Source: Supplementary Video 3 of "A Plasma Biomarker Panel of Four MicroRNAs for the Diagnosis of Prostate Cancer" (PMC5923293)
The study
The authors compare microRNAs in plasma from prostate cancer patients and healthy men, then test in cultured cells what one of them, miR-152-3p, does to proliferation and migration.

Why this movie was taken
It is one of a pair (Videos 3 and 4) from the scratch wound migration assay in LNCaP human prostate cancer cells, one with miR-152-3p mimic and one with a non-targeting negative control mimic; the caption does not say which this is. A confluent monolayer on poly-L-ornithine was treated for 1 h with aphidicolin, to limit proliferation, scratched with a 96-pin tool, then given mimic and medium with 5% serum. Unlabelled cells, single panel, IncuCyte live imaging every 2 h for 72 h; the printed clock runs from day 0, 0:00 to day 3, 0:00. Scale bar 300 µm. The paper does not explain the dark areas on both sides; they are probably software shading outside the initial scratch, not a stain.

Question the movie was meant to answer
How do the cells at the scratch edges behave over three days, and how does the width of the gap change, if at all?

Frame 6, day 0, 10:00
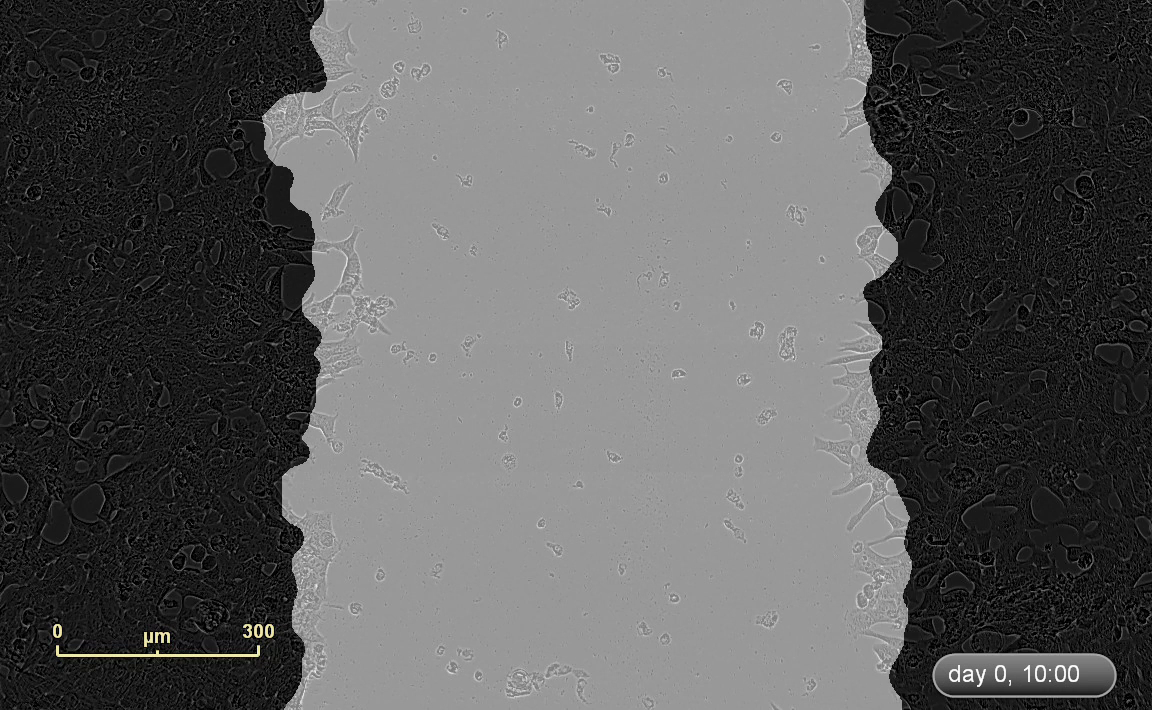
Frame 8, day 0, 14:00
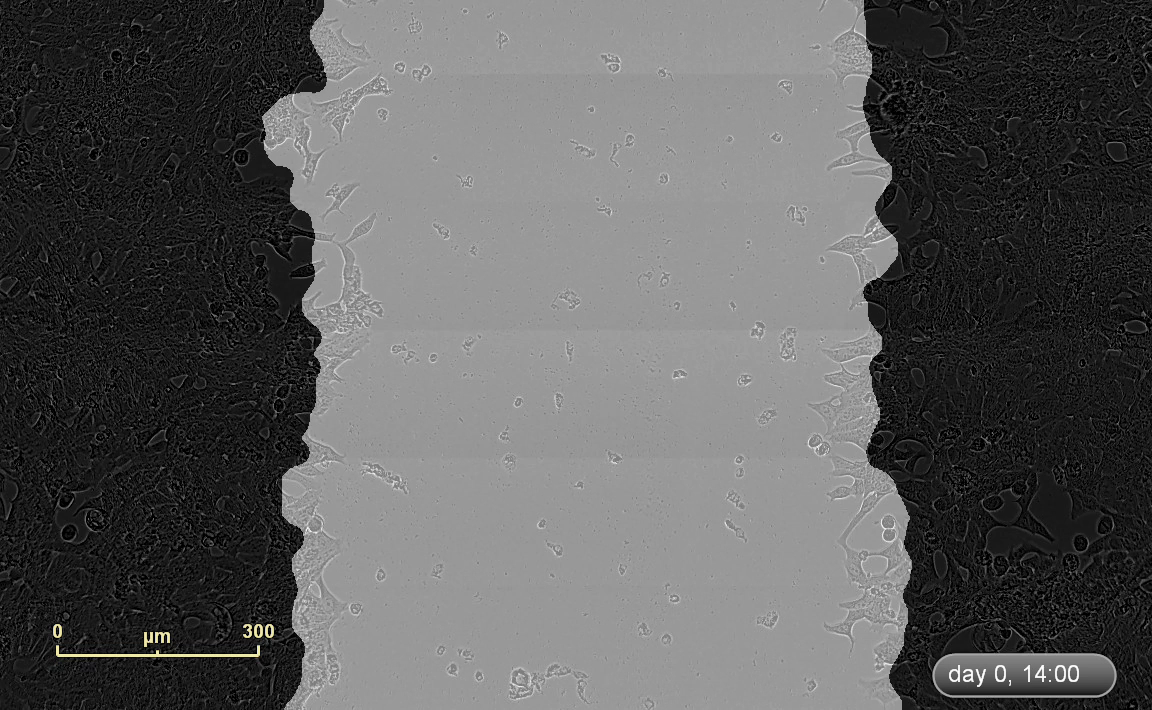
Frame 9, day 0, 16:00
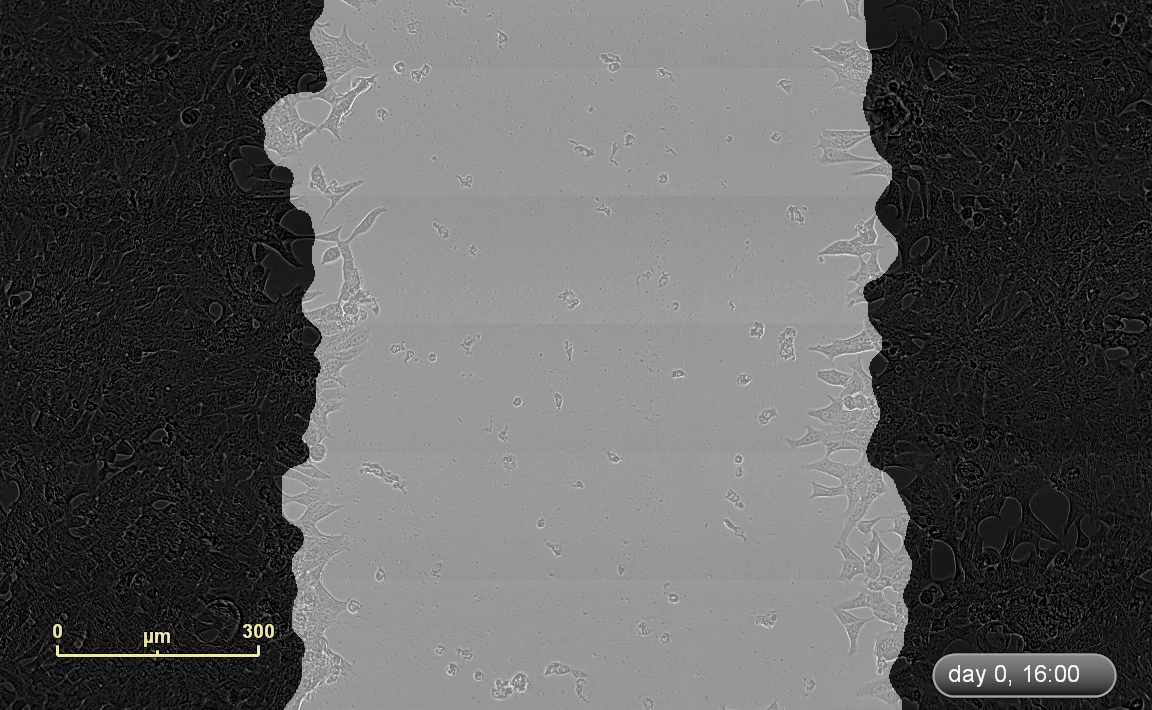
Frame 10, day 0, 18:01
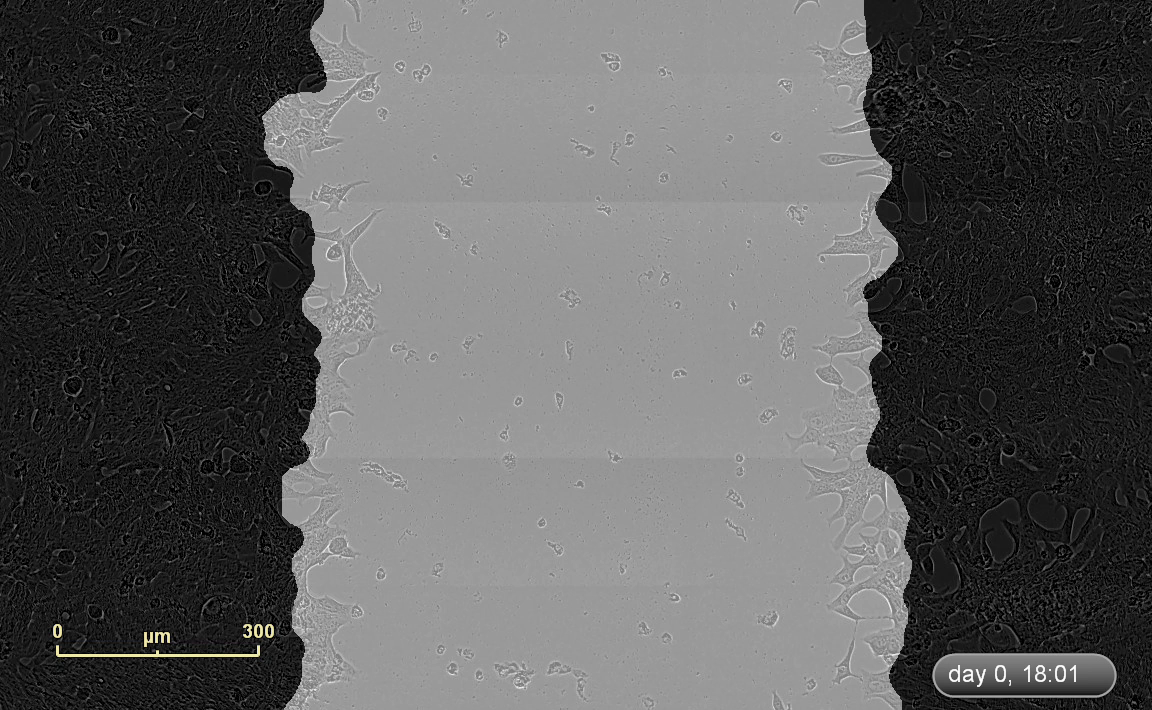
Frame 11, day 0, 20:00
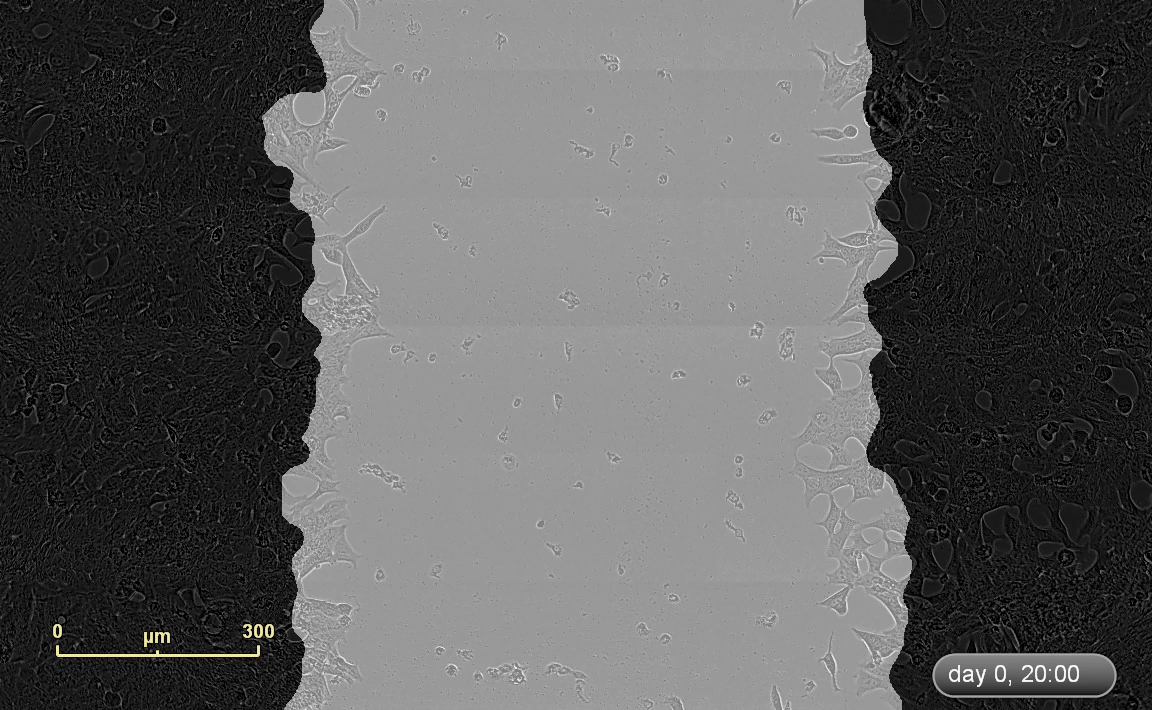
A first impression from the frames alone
Crawling cells capture and carry clumps comparable to their own size. Frames: several cells contact clumps and then travel with them, leaving the former clump site empty while untouched clumps stay fixed as landmarks. Carriers differ in fate: some crawl far, one gives a doublet, others round for many hours and one breaks into ragged bodies. Inference: adhesion to dead or dying cells, perhaps with attempted engulfment, could explain it, and load might raise the chance of rounding. Simple stickiness without any response is the main alternative. The background does not mention cargo.

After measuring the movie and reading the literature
Crawling cancer cells tow clumps of dead-cell debris
In a scratch assay, prostate cancer cells entering the gap stick to motionless clumps that look like dead cells, some nearly as big as themselves, and drag them along, sometimes for many hours; whether they eat the clumps or are harmed by them cannot be told from this movie.

What cannot be tested comes first. These movies have no dyes and one frame every 2 h, so they cannot show whether the clumps are dead, what binds them, whether they are taken inside, or whether they harm the carrier. The part of the first reading that concerns a higher risk of rounding is not supported.

What is seen is plain. After a scratch the bare strip is dotted with granular clumps, which stay in place for hours to days. When a living cell touches one, the clump often leaves with it. In the best case a clump sits still for about 22 h, a cell arrives, and both go, while nearby clumps stay. The clump covers 79% of the area of its carrier, and the pair travels about 300 um in 20 h. The same cell takes a second object and later leaves a small body behind. Another cell takes two clumps in turn.

In Video 3, 19 of 50 mapped clumps were flagged as contacted and lost, and none was lost without contact. Viewed one by one, 10 of the 19 clearly moved with a cell, 5 probably did, 3 were covered or unclear and 1 was a false detection. In Video 4 it was 9 clear, 5 probable and 8 covered or unclear of 22. Figure 5d shows that Video 3 is the negative control and Video 4 is miR-152-3p, so towing occurs in both wells. One well of each says nothing about an effect of the microRNA. Contact does not always give carriage.

Adhesion and towing is the simplest account. Uptake remains open: several carriers keep the clump outside for many hours, but in Video 4 one clump moves from the cell tip to within the cell outline at frames 36-37.

On harm, 4 of 5 isolated carriers in Video 3 end rounded, and neighbours of one ragged carrier rounded too. Against this, one carrier stayed spread, both Video 4 carriers followed to the end stayed spread, and cells without cargo also rounded.

The source passages, Figure 5 and the supplement text do not mention it. The nearest opened paper shows amoebae towing particles after 24 of 44 contacts; another shows astrocytes gathering corpses after a scratch. What is left is a new case: LNCaP cells relocating large debris. Its practical use is a caution that clumps in such assays are moved by cells.

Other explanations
1. Engulfment in at least some events: about 40%. For: the Video 4 cell above, and known uptake of dead cells by many cell types. Against: cargo of B, D and E stays visibly outside for many hours. Not decidable without labels.
2. Clumps are parts of the carriers: under 3%; the clump of A was there about 22 h before its carrier.
3. Drift or flow: under 2%; 0 of 84 clumps lost without contact. The contact flag is generous, so this is supported mainly by the events seen by eye.
4. Load or contact with dead material causes rounding or death: about 7%, lowered. For: 4 of 5 isolated carriers in Video 3 (A-D) end rounded, and neighbours that reached the remains of C became round. Against: E stayed spread; 2 of 2 isolated carriers followed to the end in Video 4 stayed spread; a Video 3 cell without a large clump rounded at 34-37; a Video 4 cell rounded without carrying. No matched carrier/non-carrier test was possible; isolation, division and treatment are confounders.
5. Some clumps are live rounded cells: about 10%; they stay rough and fixed for tens of hours.

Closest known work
Nearest: PMC6364505 (opened by passages). Dictyostelium cells drag microparticles by unspecific adhesion after 24 of 44 contacts, and objects up to five times their size. Same: touch, stick, tow. Differs: amoebae and synthetic particles.
PMC3312890 (opened by passages). After scratch injury astrocytes drag in and engulf corpses; 21 of 26 migrating neurons touching corpses died. Same: scratch debris collected. Differs: those astrocytes do not migrate; in our movies contact does not reliably lead to death.
PMC6695441 (opened by passages). All 21 normal tissue lines took up heat-killed cells, and it cites earlier work on cancer cells engulfing necrotic cells. Differs: uptake is measured, not towing.
PMC13181137 and PMC9632905 (not opened; search abstracts): prostate epithelial clearance of apoptotic cells, and engulfment by senescent tumour cells.
Left as new: only the case, LNCaP cells relocating clumps near their own size across a scratch.

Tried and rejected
Two loss tests with strict correlation cut-offs: they labelled 14 Video 3 clumps as moved without contact, but with shifts of only 0-1.4 px, so this was template failure. In Video 4 the same test gave 4 such cases, one with a 5.8 px shift at frame 25 (684,680) that I did not follow further; the later test found that clump still in place at the end.
First rolling test: 15 of 45 and 8 of 13 contacted and lost, 0 without contact in both. Replaced by a check because stitching lines inflated contact.
Fisher tests of contact against loss gave p = 0.00009 and 0.003, but I do not rely on them: a cell covering a clump raises both variables, and many contact flags are near misses.
Exact capture rate: rejected for the same reason. Automatic track of A after frame 25: rejected, it jumped to fixed debris. Carrier fate comparison: too few cells.

